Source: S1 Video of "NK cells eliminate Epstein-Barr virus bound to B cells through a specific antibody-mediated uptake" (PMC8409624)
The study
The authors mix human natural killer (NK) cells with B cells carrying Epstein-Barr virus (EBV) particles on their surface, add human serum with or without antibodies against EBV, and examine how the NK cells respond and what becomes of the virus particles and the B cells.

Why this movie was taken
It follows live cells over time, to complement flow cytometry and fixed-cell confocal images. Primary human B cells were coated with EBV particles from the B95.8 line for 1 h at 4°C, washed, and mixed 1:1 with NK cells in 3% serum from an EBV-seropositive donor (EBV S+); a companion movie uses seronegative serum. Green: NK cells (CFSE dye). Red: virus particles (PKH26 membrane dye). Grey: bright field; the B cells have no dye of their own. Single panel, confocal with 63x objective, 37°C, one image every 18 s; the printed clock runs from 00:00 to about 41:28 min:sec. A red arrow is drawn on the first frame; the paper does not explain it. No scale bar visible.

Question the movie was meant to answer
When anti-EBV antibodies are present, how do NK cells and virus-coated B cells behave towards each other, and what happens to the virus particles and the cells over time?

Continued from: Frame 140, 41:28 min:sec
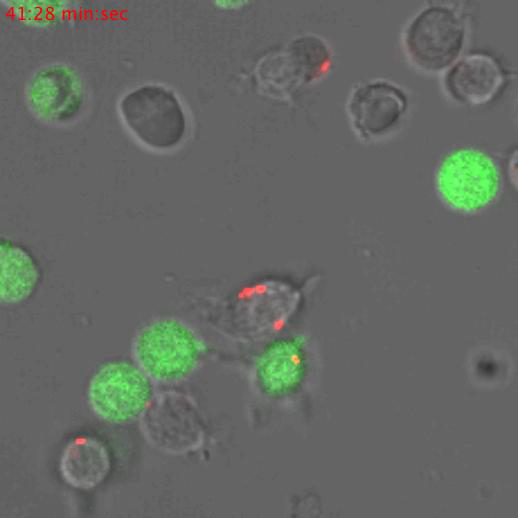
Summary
EBV-coated B cells display virus that serum IgG can coat. From other work, CD21 holds virus on the B cell, while CD16 on NK cells can bind the IgG, offering a bridge for adhesion, virus capture or killing. At 00:00 one NK cell already contacts a B cell with virus at the edge of their interface. By 07:45 it spreads into a synapse-like cup, probably through actin-driven protrusion, and virus meets this contact intermittently. A spot passes from the NK tip to its flank between 11:56 and 13:25; by 17:54 virus overlaps the NK cell's far side, and at 19:59 it remains at the NK rear while a gap separates the cells in this plane. After about a minute of re-engagement from 21:28, the B cell crawls away by 25:03, intact and, at 25:57, visibly virus-bearing. It returns by about 32:00 and wedges between the paired NK cells by 34:36, now held mainly by the neighbour of its first partner. From 38:46 to 41:28 the other cell of the pair, by position the first partner, carries virus that moves with it. None of the followed virus-bearing B cells shows clear blebbing, swelling or lysis.

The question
The movie answers partly. With anti-EBV serum, an NK cell and a virus-bearing B cell form a prolonged but reversible contact (00:00 to about 22:40), and a second NK cell takes hold from around 32:00. Virus probably moves onto NK cells: 13:07, 17:54, 19:59 and 38:46–41:28 show it best, and nearly all these sightings belong to one NK cell. Round NK cells without a virus-bearing partner show no such spots, so chance overlap is a poor explanation. Removal is incomplete, since B cells still carry virus at 41:28. The followed B cell survives 41 minutes without visible killing, although later death is possible: with anti-CD20 on tumour B cells, NK cells took from under 12 minutes to almost 3 hours to kill (PMC8008054). One optical plane cannot separate surface virus from internalised virus, and PKH26 could move with B-cell membrane. In the seronegative companion, NK cells pass or briefly touch virus-bearing B cells without spreading on them, and no spot clearly lies within an NK cell. That fits a need for antibody, but it is one small, coarser field against essentially one conjugate here.

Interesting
Virus appears at the NK cell's rear, opposite the B cell (17:54, 19:59), and an NK cell that is probably the same one still carries virus at the end. Captured particles might be carried backward by membrane flow or internal transport; confidence is low to moderate because their route is only glimpsed. Fast three-dimensional imaging with surface-quenchable virus labels and actin inhibitors could test this.

The target B cell crawls away and later joins a different NK cell (25:03–34:36). The first NK cell may hold without delivering a lethal hit, or may need longer. In other work, shedding of CD16 helps NK cells detach from antibody-coated targets (PMC6122987); that could explain the release, but nothing here reports CD16. Imaging CD16, calcium, CD107a and B-cell caspase activity for hours, with shedding or CD16 blocked, would help.

Virus repeatedly gathers where two undyed cells touch, without an NK cell (07:45, 17:54, 29:49), then fades by 41:28. The seronegative companion also shows virus at a B-cell doublet's junction, so anti-EBV IgG is not needed for this; virus itself or ordinary polarisation of the contact could gather it. Confidence in the gathering is moderate, in bridging low. Compare virus exchange between differently dyed B cells with and without CD21 blockade.

